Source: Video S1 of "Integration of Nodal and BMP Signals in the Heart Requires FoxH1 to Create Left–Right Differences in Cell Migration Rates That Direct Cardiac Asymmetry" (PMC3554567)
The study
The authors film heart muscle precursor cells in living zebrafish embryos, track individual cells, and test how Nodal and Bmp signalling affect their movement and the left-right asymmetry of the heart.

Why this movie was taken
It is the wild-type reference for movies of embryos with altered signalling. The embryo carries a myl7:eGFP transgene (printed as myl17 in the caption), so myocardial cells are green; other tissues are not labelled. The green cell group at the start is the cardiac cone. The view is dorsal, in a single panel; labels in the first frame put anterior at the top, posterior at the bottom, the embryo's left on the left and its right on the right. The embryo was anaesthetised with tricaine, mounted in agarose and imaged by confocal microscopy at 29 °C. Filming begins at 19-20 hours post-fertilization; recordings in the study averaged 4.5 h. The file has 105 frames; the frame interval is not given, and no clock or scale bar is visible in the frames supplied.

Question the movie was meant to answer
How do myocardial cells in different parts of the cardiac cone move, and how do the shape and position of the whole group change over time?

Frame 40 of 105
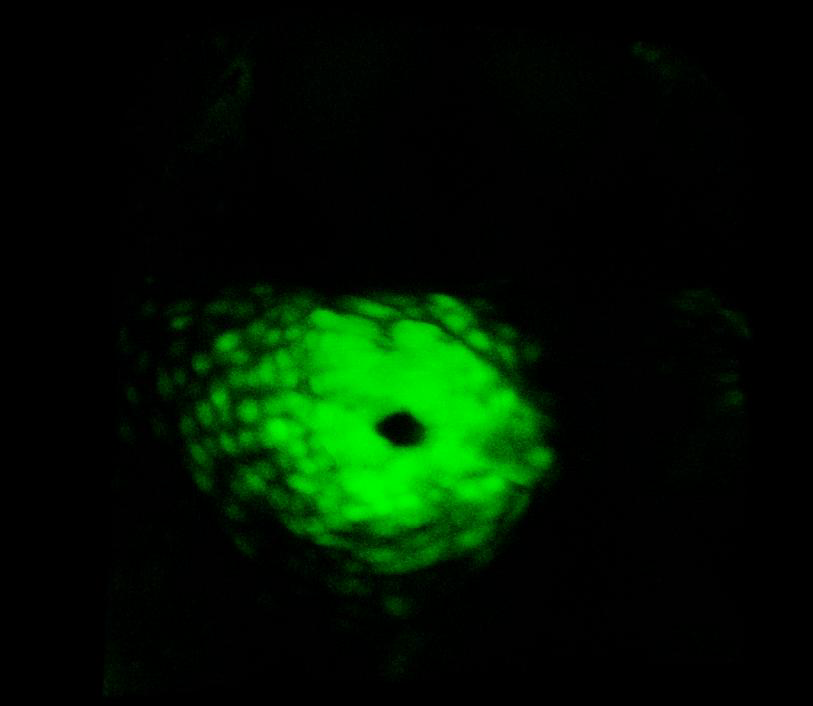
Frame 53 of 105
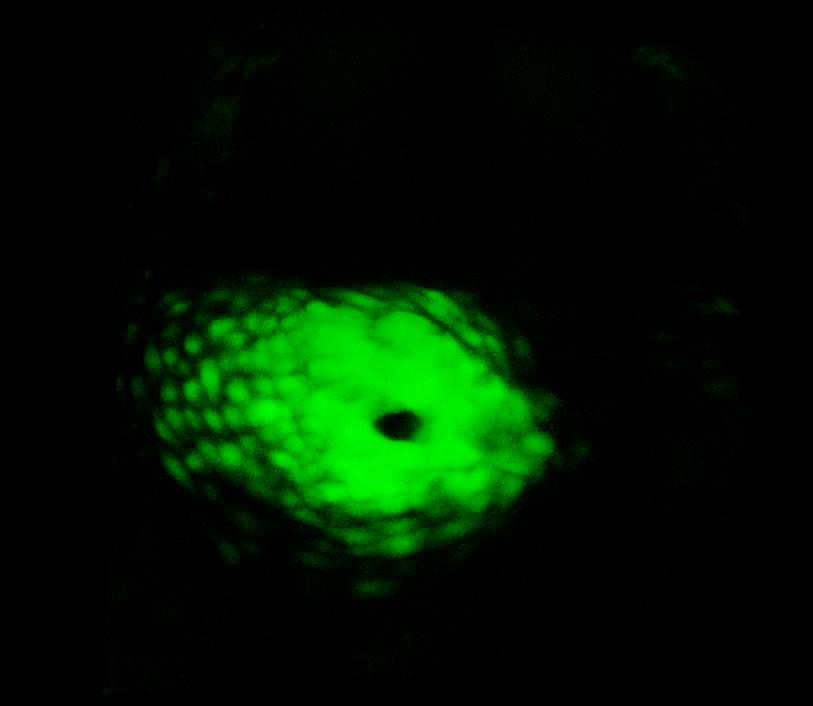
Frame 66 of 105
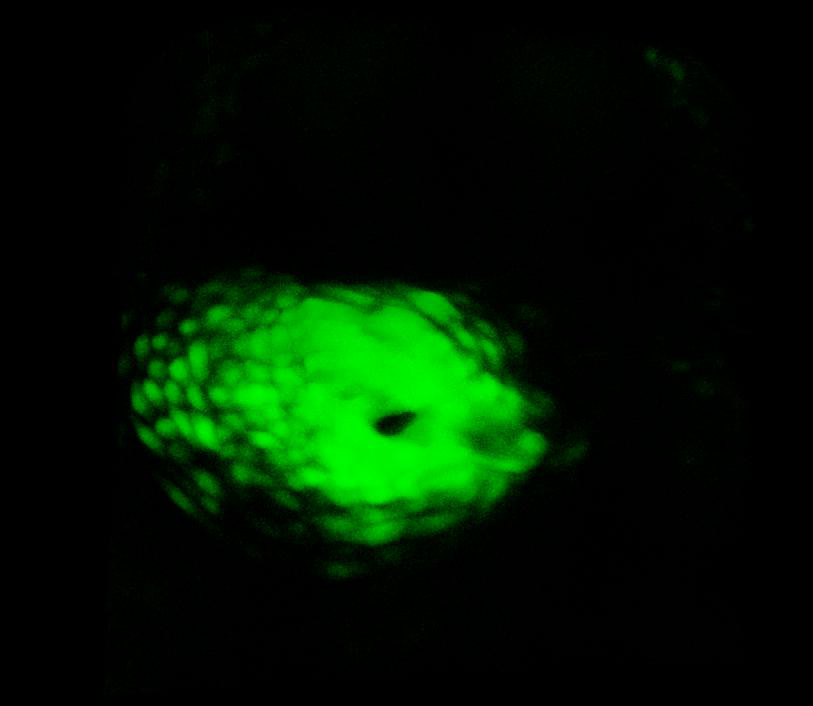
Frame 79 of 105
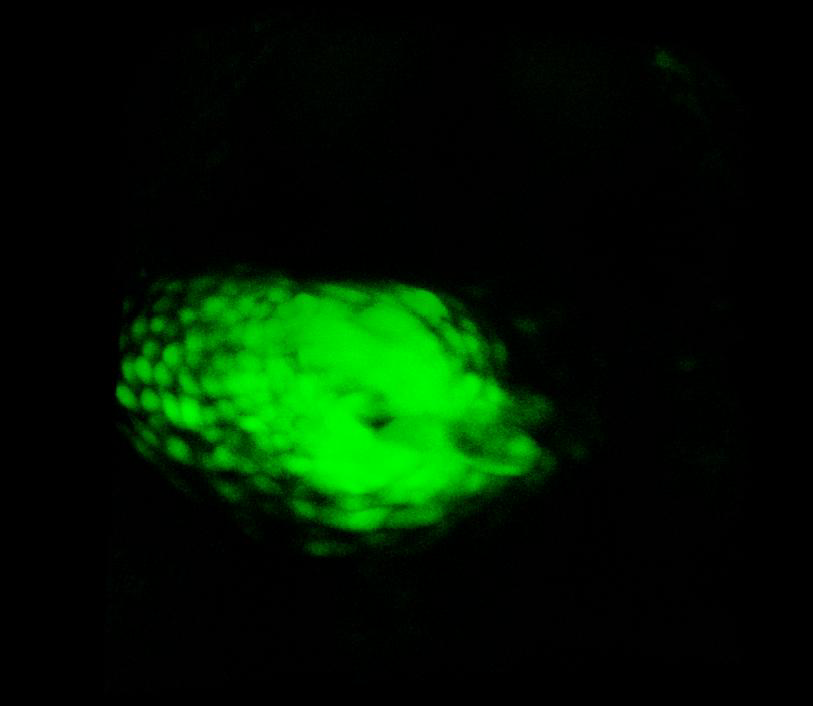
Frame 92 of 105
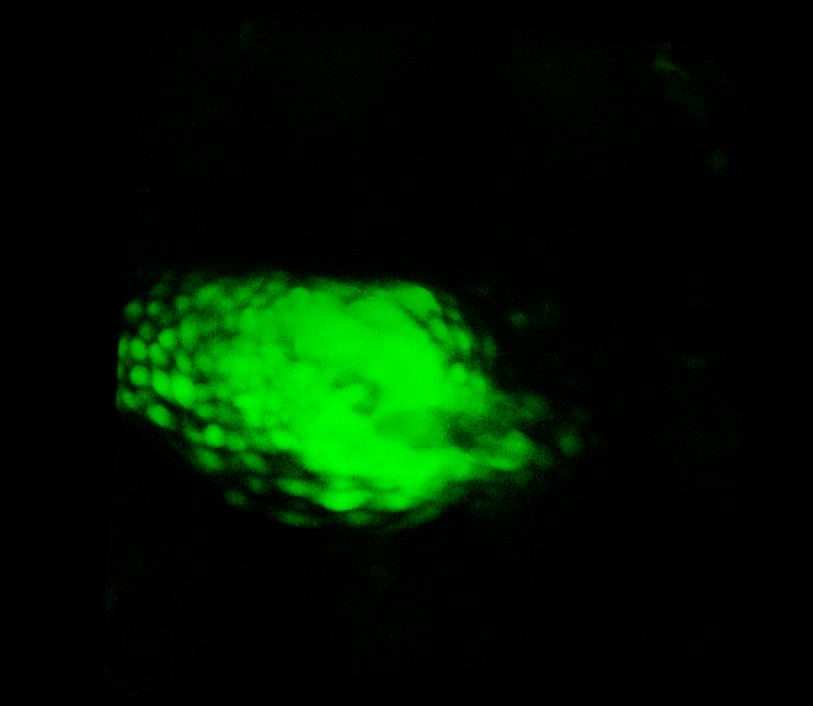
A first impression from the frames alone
A right-sided hollow grows inward until it meets the closing lumen, and both show one dim layer. Seen: a dim notch inside the right tip appears by about frames 33-40, before the lumen is clearly veiled (about 53 onward). It enlarges between a hazy anterior prong and a bright posterior lip. By about 81-92 it reaches the lumen with a fairly sharp, straight anterior edge. The hollow and the lumen's former right half reach similar intermediate brightness. Inference: one continuous deep myocardial sheet may lie under both, so the hollow would be a place where the upper layer is missing and the filled lumen a place where the new floor has arrived. The order, right rim first and lumen later, would fit folding that starts at the right edge. Known: ventral involution of the right primordium has been described in zebrafish, so the new part would be this spatial sequence and the straight free edge.

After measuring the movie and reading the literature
Right-sided notch is probably the tilting heart's end
In one normal zebrafish embryo a dim notch on the right of the heart-muscle cone comes to adjoin the closing central hole, but it travels with the tissue, stays much dimmer than the filled hole, and fits the already described folding-under of the heart's right side.

Two decisive tests could not be run: no z-stack is supplied to show which layer lies where, and there is only one wild-type movie. What follows is one embryo plus five altered ones.

The heart begins as a shallow cone of muscle cells with a central hole and becomes a tube by tipping over. The first reader saw a dim hollow inside the right tip that precedes filling of the hole, grows inward, meets it, and shares one dim layer with it.

Part of this is seen. A dim strip lies at the right tip by frames 17-25, earlier than stated; its minimum is 118 at frame 49 and 58 at frame 97. Dark lumen pixels fall later, from 1222 at frame 41 to 12 at frame 81. A near-straight anterior edge spans the lumen floor and reaches the inner hollow in 4 of 6 frames measured.

Two parts fail. The hollow does not advance through tissue: its inner edge goes from x=484 to 438, and material points from three start frames end within 4 px of it, while the strip between it and the lumen's edge stays about 60 px wide. They meet because that strip dims after about frame 85. And brightness differs two-fold in late frames, 200-207 against 75-97 at frames 88-97, so one uniform layer is not shown. The hollow also shrinks up to frame 49 before it enlarges.

The complete sequence occurs in 0 of 5 other movies. In the ntl morphant an arched posterior edge becomes the open end of a midline tube, but the lumen fills first, the opposite order. In the bmp4/spaw double morphant a floor enters the lumen without an outer hollow. The other three do not show the right-sided sequence in the frames sampled, although two have small unresolved dark gaps posteriorly.

The best account, an inference at about 0.65, is ordinary: the hollow is the outflow end of a tilting cone, and the lumen floor is infolded right/posterior wall below the roof. Thin rim cells (0.2) may explain the early dim strip. The source paper says 'center' cells involute and shows the left-jogged end state (Fig. 2A); all four figures were opened and none plots the sequence. A review describes the apex tilting right with an involute on the right, and later live imaging reports the right primordium going under. Rohr et al. 2008 could not be read.

Left as possibly new is only the order of hollow and lumen closure, one embryo each for wild type and ntl. More wild types, and re-slicing at frames 41, 66, 85 and 105, would decide it.

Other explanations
(1) Thin, weakly expressing or loosely packed rim cells rather than a missing upper layer. For: dim strip by f17-25 that travels with tissue. Against: it deepens (118 to 58) while the roof stays 226-242, and it shares the roof edge. Likelihood 0.2; may account for the early phase even if the best explanation holds later.
(2) Scattering, depth or bleaching. For: projection of an object that tilts; hazy anterior prong. Against: sharp edge, bright posterior lip next to it, steady roof. Not separable without z. Likelihood 0.1 as main cause.
(3) The reader's model: fold from the right rim, free edge invading until it meets the lumen, one uniform sheet below. For: order in 1 of 1 wild type; shared edge. Against: no advance relative to tissue (3 of 3 start points), unequal brightness (3 of 3 late frames), opposite order in ntl. Likelihood 0.05.

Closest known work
Nearest opened: PMC8230053 (review, section read). Same: cone apex tilts to the right, creating an involute on the right side (citing Rohr et al. 2008); left becomes dorsal and right ventral; apex anchors the outflow tract. Differs: no frame-by-frame order of hollow and lumen closure.
PMC9492702 (passages read): dorsal live imaging with membrane GFP; right primordium involutes ventrally and its posterior part is hidden soon after rotation begins; left and right give roof and floor. Differs: no hollow-to-lumen sequence in passages read; its movies not viewed.
PMC10560569 (passages read) and PMC12539208 (passages read): cone-to-tube transformation and migration; no such sequence found.
Not read: Rohr et al. 2008, the original report of asymmetric involution; searches did not return it and it may show this.
Left as possibly new: only the order of rim hollow and lumen veiling, in one embryo.

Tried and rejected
Enclosed-basin detection for onset: before f41 it follows posterior intercellular gaps. Saturation as cause of the floor plateau: plateau 195-207 is below the ceiling. Line fit over x 385-500: 6-8 px residuals because the gradient jumps to other cells; straightness is claimed only for x 391-457 and fails in f73 and f105. Flow in near-uniform roof is weakly constrained; checked against the tip cell peak, 540 to 512 against 545 to 520 by flow. Moving-box area is rough and not monotonic. A-P kymographs of the other movies are confounded by lateral drift, so they were not used for order except ntl, where maps and frames agree. Not runnable: z re-slicing, second wild type.

